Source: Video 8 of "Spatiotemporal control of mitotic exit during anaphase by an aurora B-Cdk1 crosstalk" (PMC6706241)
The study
The authors use live spinning-disc confocal microscopy and acutely added drugs in Drosophila and mammalian cells, including human lines, to ask how the kinases Cdk1 and Aurora B and the degradation of B-type cyclins relate to the timing of mitotic exit.

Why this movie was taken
It belongs to a set of human-cell experiments in which the proteasome is blocked with MG132 (20 µM) at about anaphase onset, alone or followed by a second drug. Here a U2OS cell stably expresses H2B-GFP (chromosomes, shown in magenta) and mCherry-α-tubulin (microtubules, shown in green), so the display colours do not match the fluorophore names. The Aurora B inhibitor ZM447439 (4 µM) was added 40 min after anaphase onset. Single panel, one frame per minute; the printed clock is h:min and runs from 00:00 to 07:00. The caption does not say which event clock zero marks. No scale bar is visible in the frames supplied.

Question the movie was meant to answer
With the proteasome blocked, what do the chromosomes and microtubules do after Aurora B is inhibited, and does the cell leave mitosis, and if so when?

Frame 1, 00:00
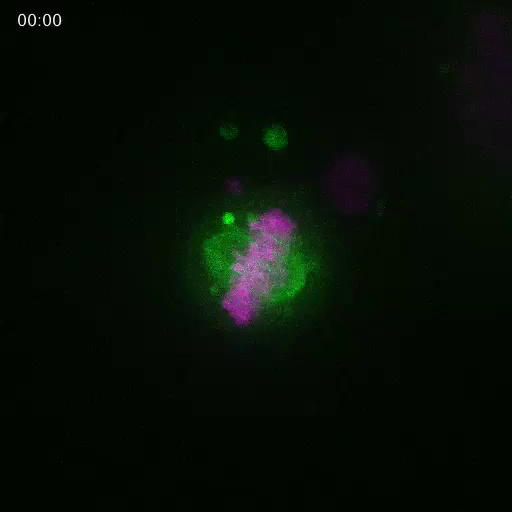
This U2OS cell is in metaphase or at the very brink of anaphase, with its chromosomes still held together between the two halves of a spindle. H2B marks condensed chromatin gathered into one thick, ragged plate across the rounded cell, and α-tubulin marks a dome of spindle microtubules on each side. No gap splits the plate, so the sister chromatids have not visibly separated.

Normally, once kinetochores are attached, APC/C-Cdc20 marks securin and cyclin B1 for destruction by the proteasome. Securin loss frees separase to cut cohesin, while cyclin B loss lowers Cdk1 activity so that phosphatases can reverse mitotic phosphorylation. Chromosomes then decondense, the nuclear envelope re-forms and the spindle gives way to a midzone and midbody. Aurora B corrects attachments at centromeres, then moves to the central spindle in anaphase.

MG132, given around anaphase onset, should preserve whatever B-type cyclin remains, leaving a cell that may have separated its chromatids yet kept some Cdk1 activity. Adding ZM447439 40 min after anaphase onset then asks whether Aurora B helps hold that cell in mitosis. The frame cannot show cyclin levels or whether MG132 is already present, so the signs of exit to follow are chromatin decondensation and spindle reorganisation.

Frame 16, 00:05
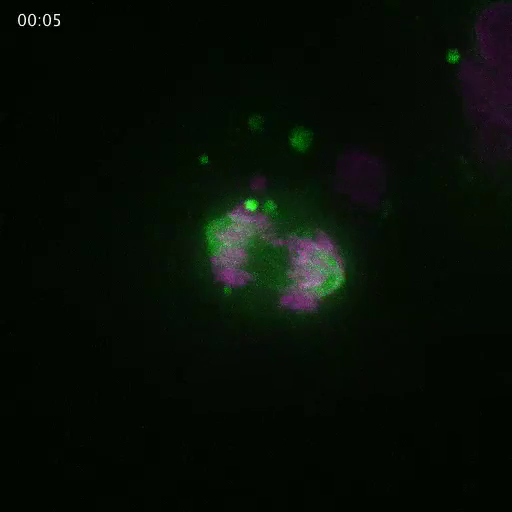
The cell has entered anaphase: its sister chromatids came apart and moved to opposite spindle halves. The H2B plate stayed whole through 00:02, broadened at 00:03 and split by 00:04, leaving two well-separated masses at 00:05. Anaphase onset is therefore at about 00:02 to 00:03, so clock zero falls slightly earlier and ZM447439 should arrive near 00:43.

Such an abrupt split implies that separase has cut cohesin, so enough securin had already been destroyed. Whether or not MG132 is acting yet, it came too late to prevent this step. The chromatids draw close to the tubulin caps as kinetochore fibres shorten (anaphase A), while the caps themselves move apart (anaphase B). Tubulin between the masses is still weak, with no compact midzone bundle yet.

A thin H2B strand still reaches between the masses along one edge, probably trailing chromosome arms or a lagging chromatid. Chromatin remains condensed and no furrow is evident, so segregation has begun without visible mitotic exit.

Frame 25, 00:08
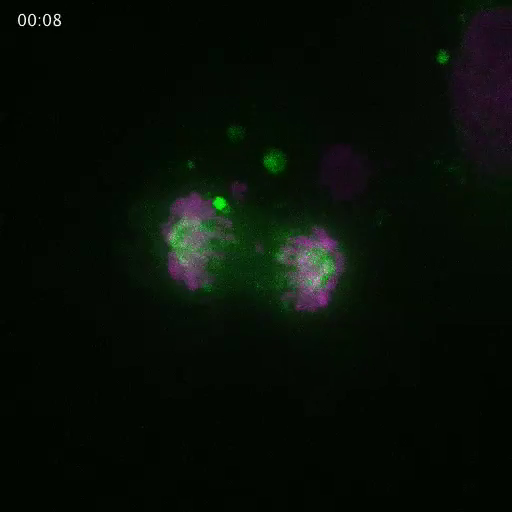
Anaphase B now dominates: the spindle is elongating and carrying the two chromatid sets apart, with the distance between the H2B masses growing by about half in three minutes, fairly steadily. Antiparallel microtubules probably slide apart between the poles while cortical dynein pulls on astral microtubules, but this movie cannot separate the two forces.

Anaphase A looks nearly complete. Each chromatid set curves around its pole, with the tubulin focus nested inside the chromatin and ragged arms trailing toward the equator, as expected when kinetochores lead and arms follow.

The H2B strand between the masses parted by 00:06, so it was mostly trailing arms. A faint H2B speck remains in the gap at 00:07 and 00:08, possibly a lagging chromatid or fragment.

Tubulin between the masses stays diffuse, without a compact midzone. Chromatin is still condensed and no furrow is evident, but this early that would not distinguish normal anaphase from a cyclin B-sustained delay.

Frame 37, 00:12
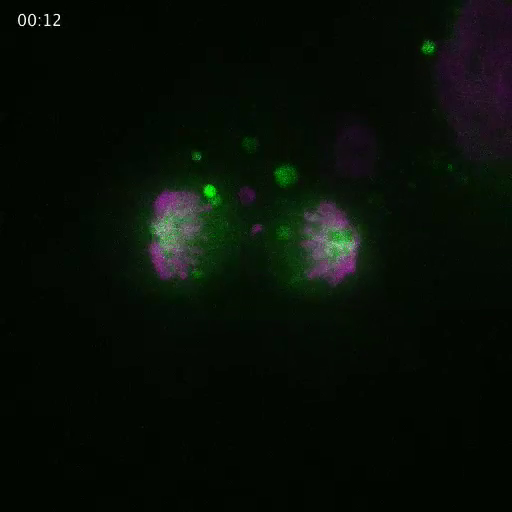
The cell is still in anaphase B, carrying its chromatid sets about a quarter farther apart in four minutes, at roughly half the earlier speed.

What stands out is the lack of a central spindle. About 10 min after anaphase onset, the tubulin forms two clouds, one around each chromatid set, with a darker strip between them instead of a compact bundle. In other human cells, falling Cdk1 activity lets PRC1 gather overlapping microtubules into short midzone bundles within about 5 min (PMC8500333). Persistent cyclin B under MG132 could prevent that, but the block alone need not: in the study's MG132-only U2OS cell a thick bundle spans the gap by about 00:11, while another MG132-treated cell also lacks one at 00:12. How much cyclin B remained when MG132 took effect may decide this; Cdk1 is not measured here. The tubulin outline also narrows at the equator, from about three quarters of its width around the sets at 00:08 to about a third, so a furrow is probably closing, although no membrane marker proves it.

The H2B speck in the gap persists and looks sharper, so a lagging chromatid or fragment probably remains at the equator. Each set stays condensed, with trailing arms and a polar tubulin focus, so there is no sign of nuclear reassembly yet.

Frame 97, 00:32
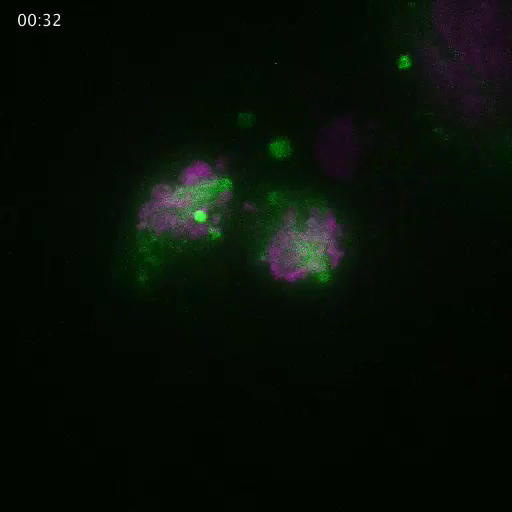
The cell is stuck in an anaphase-like state: about 30 min after anaphase onset, when U2OS chromatin would normally be decondensing around a midbody, each H2B mass is still condensed, with ragged, separate-looking arms. Residual cyclin B-Cdk1 activity protected by MG132 probably explains this, though the movie does not measure it. ZM447439 is not due until about 00:43, so this is the state before Aurora B inhibition.

Spindle elongation ended around 00:15. The sets then turned and drew closer, ending about a fifth nearer than at 00:12. A missing midzone need not be the reason: in the study's MG132-only U2OS cell the sets also draw about an eighth closer between 00:13 and 00:26 while a midzone bundle still joins them. Tilt may contribute here.

Microtubules have reorganised within each set. The polar tubulin focus became an elongated array running through the chromatin by 00:19 to 00:25, with chromosomes spread around it. Each half may be building a small spindle, as mitotic kinase activity would favour, but two poles are not resolved. At about 00:18 an arm stretches from one set toward the H2B speck between them, as a chromatid left behind might show, and the speck remains. A dark gap still separates the tubulin clouds, which fits a furrow but does not prove one.

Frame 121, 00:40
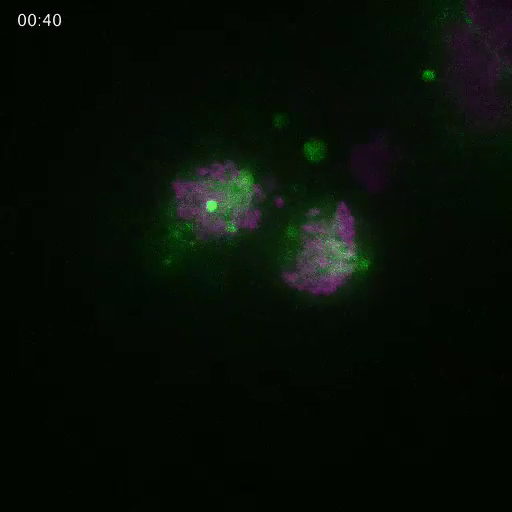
The cell remains arrested in an anaphase-like state, and its two chromatid sets are still being rearranged by active microtubules. About 38 min after anaphase onset, H2B still resolves ragged, condensed arms in both sets, with no smooth nuclear outline. ZM447439 is due near 00:43, so this is effectively the last view before Aurora B inhibition.

In one set, the elongated tubulin array shortens into a broader patch, and chromosomes form a rough rosette around it. This could be remodelling or the array tilting toward the viewer. In the other, the tubulin focus shifts to the side facing away from its sister, and microtubules fan into chromatin that splays open. That resembles a monopolar array more than the small two-poled spindle I suggested earlier. The very bright, round tubulin spot is probably an aggregate, so I would not count it as a pole.

The sets stay about equally far apart, with the H2B fragment still between them. Sustained Cdk1 activity remains the likeliest, unmeasured, explanation for the arrest.

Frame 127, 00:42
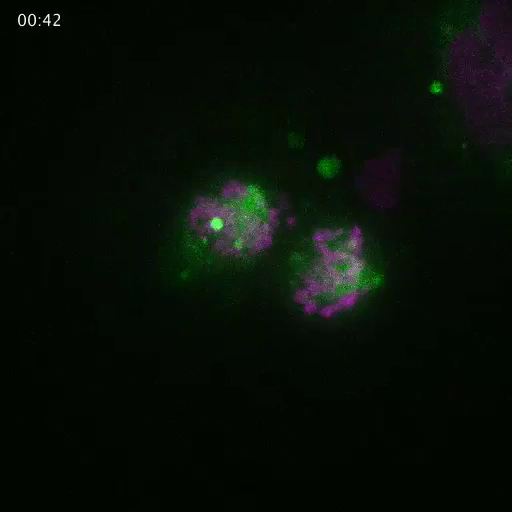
The cell is still arrested with condensed chromosomes, and both chromatid sets remain engaged with organised microtubules. In the set with the outward-facing tubulin focus, that focus now reads as a cone pointing away from the sister set. H2B surrounds it as thick, separate arms with gaps between them, which strengthens the monopolar reading. In the other set, tubulin is concentrated toward one edge while chromosomes form clumps around it, so its array also looks lopsided, though a single pole is not resolved. The H2B fragment persists between them.

The whole field, neighbouring cells included, jumps together between 00:41 and 00:42, so this is not cell migration, and a focus change could explain some of the newly visible gaps. The jump may reflect handling of the dish to add ZM447439, expected near 00:43, but the movie does not mark the addition. No decondensation or microtubule loss is visible, so there is no sign yet of exit or of a response to Aurora B inhibition.

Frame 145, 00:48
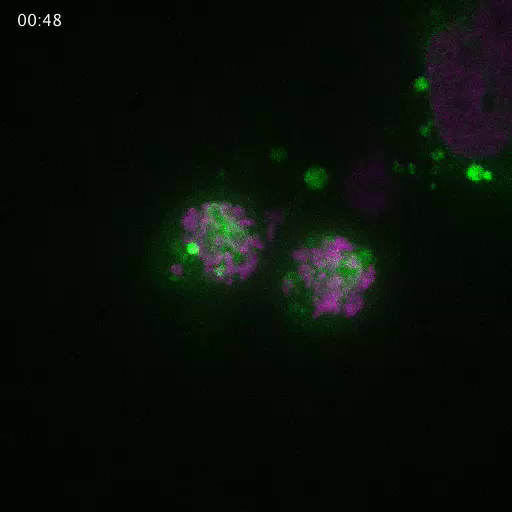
The cell remains in its anaphase-like arrest through the first minutes after ZM447439 should have arrived (about 00:43). H2B still resolves thick, separate chromosome clumps in both sets, with no smooth nuclear outline, so any loss of Aurora B activity has not yet produced visible decondensation. Inhibitor entry and dephosphorylation of its substrates take time, so this does not show that Aurora B is dispensable.

The microtubule arrays continue to change. In one set, the outward-facing tubulin cone persists to about 00:46, then shortens into a rounded patch enclosed by chromosomes at 00:48. The other set becomes a rounder rosette around a central tubulin network. Chromosomes may be redistributing around the poles, or each array may be tilting toward the viewer; a gradual focus drift, with the neighbouring nucleus sharpening too, adds uncertainty.

Two H2B bodies now lie close together between the sets. One is the speck left in the gap at anaphase. The dimmer, rounder one is probably the body that already lay beyond the end of the metaphase plate at 00:00, so it is chromatin that was never aligned rather than a chromosome just lost. Another small body, outside the set with the bright tubulin spot, may be a poorly attached chromosome or newly in focus. The sets stay about equally far apart, so spindle elongation has not resumed.

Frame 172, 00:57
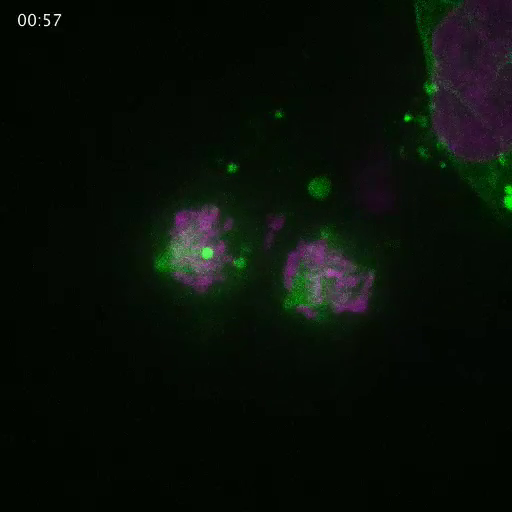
The cell still has not left mitosis about 14 min after ZM447439's expected arrival: H2B remains in dense, ragged clumps and bands without a smooth nuclear outline. Individual arms are harder to separate than at 00:48, especially in the set containing the bright tubulin spot, but focus is also drifting, so I would not call this decondensation.

Both microtubule arrays keep turning. In the set that was a rosette, tubulin shifts off-centre by 00:51 into a stable outward-pointing cone, with chromosomes on its other side. In its sister, the outward-side tubulin patch becomes central by 00:51, then lies at the edge nearer the first set by 00:57, while chromosomes fan away. This supports monopolar arrays seen from changing angles, making the rosettes probably end-on views.

Aurora B inhibition, if effective, has not yet dissolved these arrays. Residual Cdk1 activity could still sustain them, or the response may simply be slow. Both small H2B bodies remain between the sets. The sets lie about a tenth farther apart than at 00:48, which chromosomes fanning away from sister-facing or outward poles could produce without renewed spindle elongation.

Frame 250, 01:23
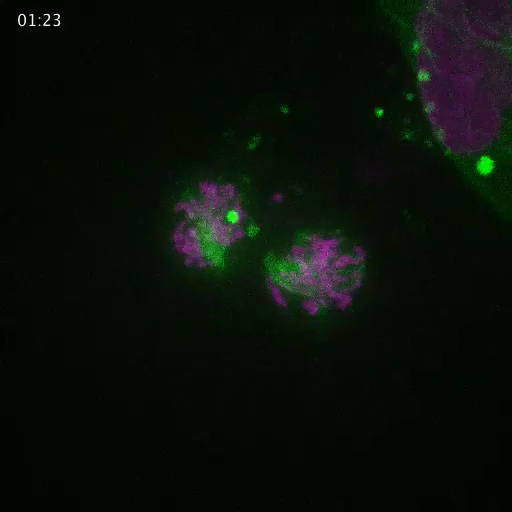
The cell is still in mitosis about 40 min after ZM447439's expected arrival. H2B again resolves thick, separate arms in both sets, so their blurring at 00:57 was a focus effect rather than early decondensation. Microtubules still run among the chromosomes, with no sign of a sealed nucleus.

Both arrays remain organised but keep reorienting. One tubulin cone swings gradually from outward-facing to the side nearer its sister. The other lies at the edge of its set until about 01:10, spreads through the chromosomes by 01:19, and faces its sister at 01:23 with chromosomes fanned away. This fits two unanchored monopolar arrays, and the sets drift about a tenth closer.

In other human cells, Aurora B inhibition can override a checkpoint arrest by releasing APC/C, but exit then requires cyclin B degradation. MG132 would block that step, probably explaining the lack of rapid exit here. Slower exit remains possible, and effective Aurora B inhibition is assumed, not shown.

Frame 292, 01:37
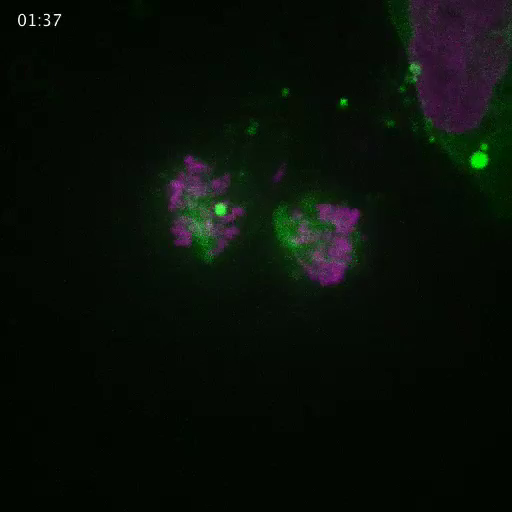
The cell is still holding its mitotic state about 95 min after anaphase onset and 54 min after ZM447439's expected arrival. H2B remains bright and clumped, with separate chromosomes in one set, while the neighbouring interphase nucleus shows the dim, smooth, bounded H2B expected after exit.

The microtubule arrays persist but are loosening or turning. In one set, the sister-facing tubulin cone broadens by about 01:30 into a patchy crescent, and chromosomes gather opposite it in a thick band. This still fits a lopsided, probably monopolar array. Weaker pole focusing, perhaps from Aurora B inhibition, could explain the spread, but so could tilt. In the other set, tubulin becomes more central, with chromosomes on both sides.

Only one isolated H2B body is now clearly visible between the sets. It looks rod-shaped, like a condensed chromosome or chromatid, but I cannot tell whether it is the speck left at anaphase or the body that was already off the metaphase plate. The sets have regained slightly more separation, too little to call renewed anaphase B. MG132-protected cyclin B-Cdk1 remains the likeliest cause of the arrest, still unmeasured.

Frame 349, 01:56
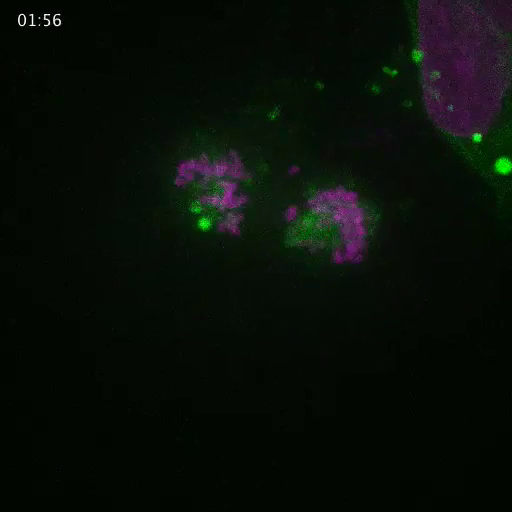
The cell is still in mitosis about 73 min after ZM447439's expected arrival. H2B remains in knobbly, condensed clumps with no smooth nuclear outline, and the chromatid sets have not clearly moved apart.

The two microtubule arrays now look different. In the set that had the broad crescent, tubulin gathers by 01:43 to 01:47 into a wide cone on the side away from the chromosomes, and by 01:56 the chromosomes curve around it in a thick arc. This rebuilt asymmetry supports a monopolar array and weakens my suggestion of lasting pole defocusing. In the other set, chromosomes ring a compact tubulin centre at 01:43, and tubulin points toward the sister at 01:47. It then becomes faint and diffuse among the chromosomes, so this array may be weakening, or turning out of focus.

The bright tubulin spot travels around that set without chromosomes orienting to it, which supports an aggregate. Continued chromosome condensation suggests that losing Aurora B activity, if ZM447439 worked, is not enough for prompt exit while the proteasome is blocked.

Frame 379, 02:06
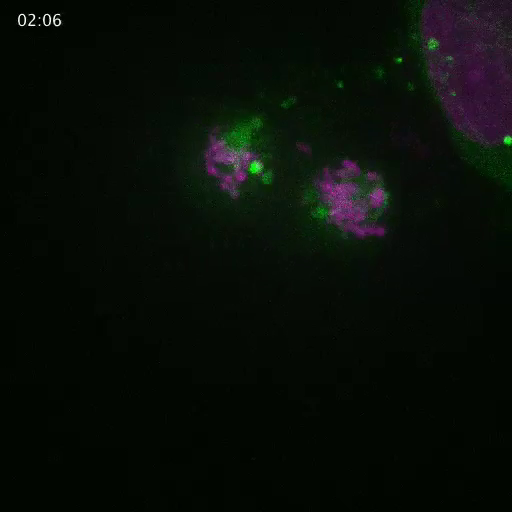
The cell is still in mitosis about 83 min after ZM447439's expected arrival, and both chromatid sets keep turning on active microtubules. The array I thought might be weakening was probably out of plane. By 01:58 its chromosomes form an open ring around a bright tubulin centre, and from 02:01 to 02:04 the tubulin swings out into a cone on one side, with chromosomes packed opposite. A ring that becomes a cone with a chromosome cap within minutes is what a monopolar array would show as it rolls from end-on to side view.

The sister set does the reverse: its wide cone is gone by 01:58, and chromosomes fill a rosette with only patchy tubulin. Its pole has probably tilted out of the plane, though real microtubule loss is not excluded.

The bright tubulin spot overlaps the ring's centre at 01:58 but lies apart from the cone by 02:04, again fitting an aggregate. H2B remains knobbly and the sets stay equally far apart, so neither exit nor renewed elongation has begun.

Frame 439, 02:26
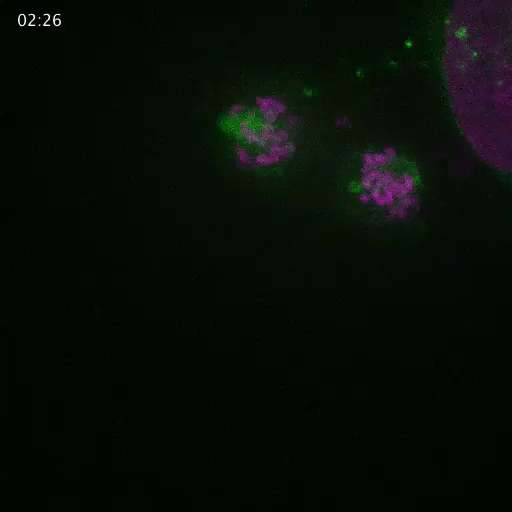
The cell is still in mitosis about 103 min after ZM447439's expected arrival, and its microtubules keep rearranging condensed chromosomes. H2B remains in knobbly, separate clumps in both sets, unlike the smooth neighbouring interphase nucleus.

In the set that showed a cone at 02:06, tubulin nearly leaves view by 02:09 and the chromosomes part into two clumps by 02:13. Tubulin then returns as a broad wedge facing away from the sister, framed by a chromosome arc at 02:19, becomes ringed at 02:23 and is an outward cone again at 02:26. This again fits a rolling monopolar array, so the brief gap need not mean chromosomes were being segregated.

The sister's tubulin reappears facing the first set by 02:09 to 02:13, which favours tilt over the microtubule loss I left open. Later it is weak and patchy on both sides, so polarity there is unclear.

The distance between sets only fluctuates. Sustained cyclin B-Cdk1 could maintain this state without Aurora B activity, but neither is measured.

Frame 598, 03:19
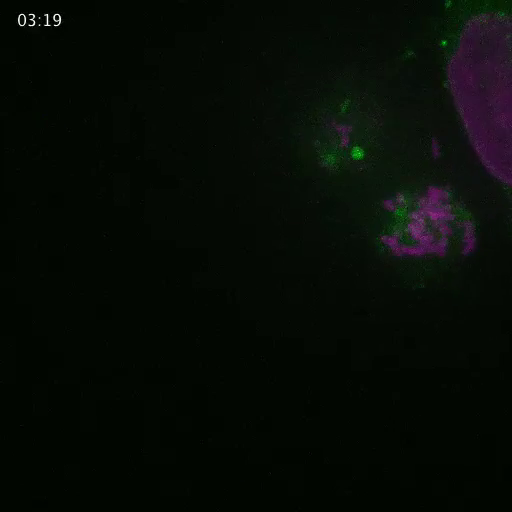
The cell is still in mitosis about 156 min after ZM447439's expected arrival. The set nearer the interphase neighbour keeps thick, separate chromosomes to 03:19, and the isolated H2B rod also stays condensed.

In that set, tubulin faces the sister at 02:35, with chromosomes in a thick band and fainter tubulin beyond it. This could be a brief plate between two unequal poles, so I would not call this array strictly monopolar. By 03:01 the chromosomes form a rosette, and by 03:19 they are spread more broadly around patchy tubulin.

The other set still shows a tubulin cone at 02:44 and chromosomes capped by outward tubulin at 02:53. By 03:01 only a few of its chromosomes are visible, and at 03:19 just a small piece remains. Because the visible pieces stay clumped and no dim, smooth nucleus replaces them, most of the set has probably moved out of the focal plane rather than decondensed. Its microtubule state is therefore uncertain. The persistent arrest still fits MG132-protected cyclin B-Cdk1, unmeasured here.

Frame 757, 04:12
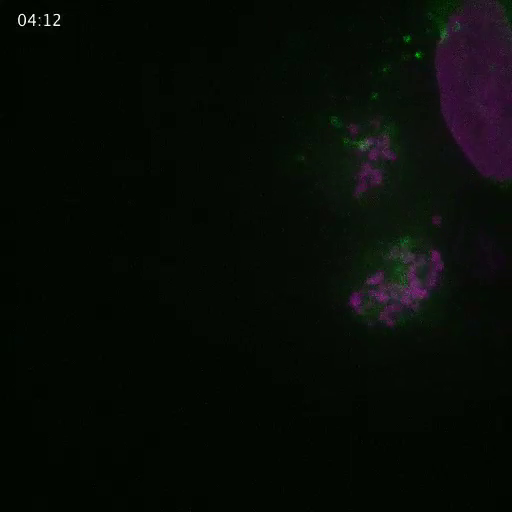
The cell is still in mitosis about 209 min after ZM447439's expected arrival, and its chromosomes remain condensed and mobile. The set that had nearly vanished returns by 03:28 as discrete H2B clumps, confirming that it had left the focal plane rather than decondensed. It opens into a ring by 03:54, then a loose row of separate chromosomes.

In the set with more chromosomes in view, a small group splits from the main mass at 03:37, with a tubulin patch on each side of the gap. By 03:54 the chromosomes form one rough ring, and by 04:12 an arc around diffuse, sister-facing tubulin. The two patches suggest more than one microtubule focus, so a single rolling monopole may be too simple. Tubulin is diffuse but holds steady through this interval, at about a third of its starting brightness, a level it had reached by about 03:00. The study's MG132-only U2OS cell fades to a similar fraction by then, so the loss need not reflect Aurora B inhibition; bleaching or gradual microtubule loss could explain it.

Both sets and the H2B rod drift together past the neighbouring nucleus without clearly separating. Condensation over this long still points to MG132-protected cyclin B-Cdk1, unmeasured, rather than a merely slow response to Aurora B inhibition.

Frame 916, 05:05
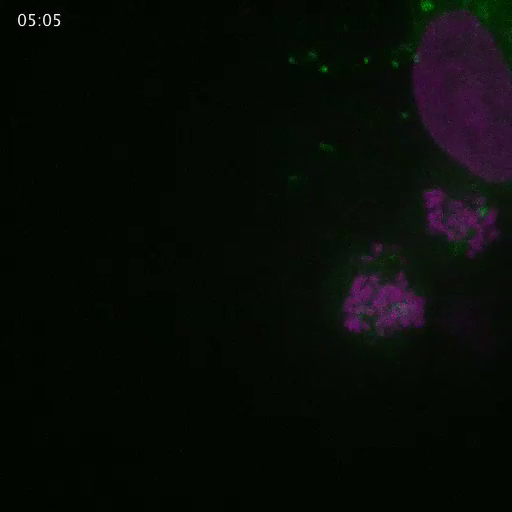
The cell is still in mitosis about 262 min after ZM447439's expected arrival: H2B remains in knobbly, separate chromosomes in both sets, beside the smooth nucleus of the interphase neighbour.

The smaller set now looks like a short spindle. From about 04:15 a tubulin spot lies on each side of its chromosomes, and at 04:37 to 04:43 one spot is at the outer end and one faces the sister set, with most chromosomes between them. Either could be an aggregate, and by 05:05 they are no longer opposite each other. The isolated H2B rod moves up to the sister-facing spot by 04:38 to 04:43 and joins the edge of this set by about 04:47. Its microtubules have probably captured a condensed chromosome that had been left out.

In the larger set, a sister-facing tubulin patch persists to 04:30. By 04:39 the chromosomes stretch into two loose groups, form an open network by 04:56, then pack together at 05:05 with a few left on the sister-facing side. Tubulin there is dimmer by 05:05, through microtubule loss, bleaching or tilt.

The sets lie about a seventh closer by 04:47 and stay near that spacing, the opposite of renewed anaphase B. MG132-protected cyclin B-Cdk1 still best explains the arrest, though unmeasured.

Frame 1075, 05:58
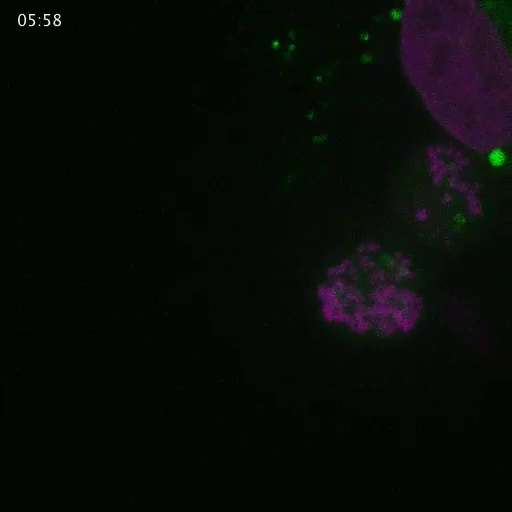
The cell is still in mitosis about 315 min after ZM447439's expected arrival. Its H2B remains in separate, knobbly chromosomes rather than a smooth nucleus like the neighbour's, but both sets are spreading into looser arrangements.

In the larger set, the packed chromosomes begin to part by 05:14, open into a rough ring by 05:40, and form a broad cup around faint, sister-facing tubulin at 05:58. The other set stays compact until 05:40, then scatters by 05:49 into loose groups, though some chromosomes may have left the focal plane. Its two tubulin spots lie on the same outer side at 05:31, and one dominates later, so any two-poled arrangement there was brief.

Much of the remaining tubulin is diffuse, and it outlines a separate rounded body around each set with a waist between them, so the cell has probably cleaved at least partly although its chromosomes never left mitosis. Weaker microtubule arrays may hold the chromosomes less tightly, although bleaching and tilt could contribute. The slightly wider late spacing accompanies this scattering and need not be spindle elongation. Chromosomes that loosen without decondensing are not exiting mitosis, consistent with MG132-protected cyclin B-Cdk1, still unmeasured.

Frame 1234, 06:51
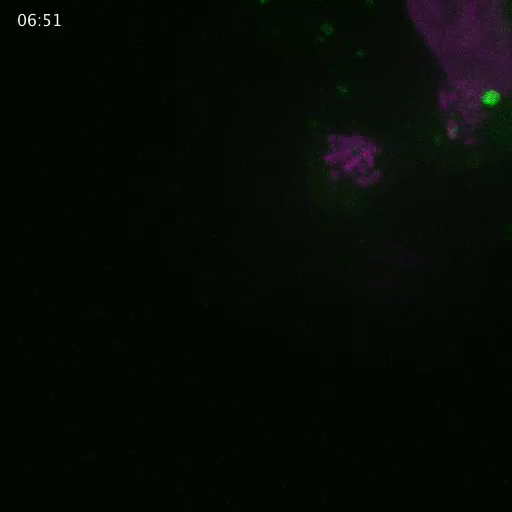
The cell is still in mitosis about 368 min after ZM447439's expected arrival, and its loosened chromosomes have gathered again without decondensing. In the larger set, the broad cup closes into a thick band by 06:07, and by 06:33 separate finger-like arms project from a compact cluster. The other set's scattered groups gather into a clump on the side away from the sister, with small tubulin foci left on the sister-facing side, as chromosomes pushed away from a pole would lie. This leaves the two chromosome masses about a fifth farther apart than before the scattering, without any midzone that would suggest renewed anaphase B. The regrouping shows that some microtubule forces probably still act on the chromosomes.

Those arrays are nevertheless weak: around the larger set, tubulin is mostly a diffuse, round halo by 06:42, although bleaching or tilt could hide fibres. By 06:51 the field has shifted, the larger set shows a smaller profile, and the other set overlaps the edge of the neighbour's nucleus as dim, separate clumps, so focus probably contributes to the dimming. H2B clumps remain, with no nucleus-like outline of their own. This still fits MG132-protected cyclin B-Cdk1, unmeasured, maintaining mitosis despite Aurora B inhibition.

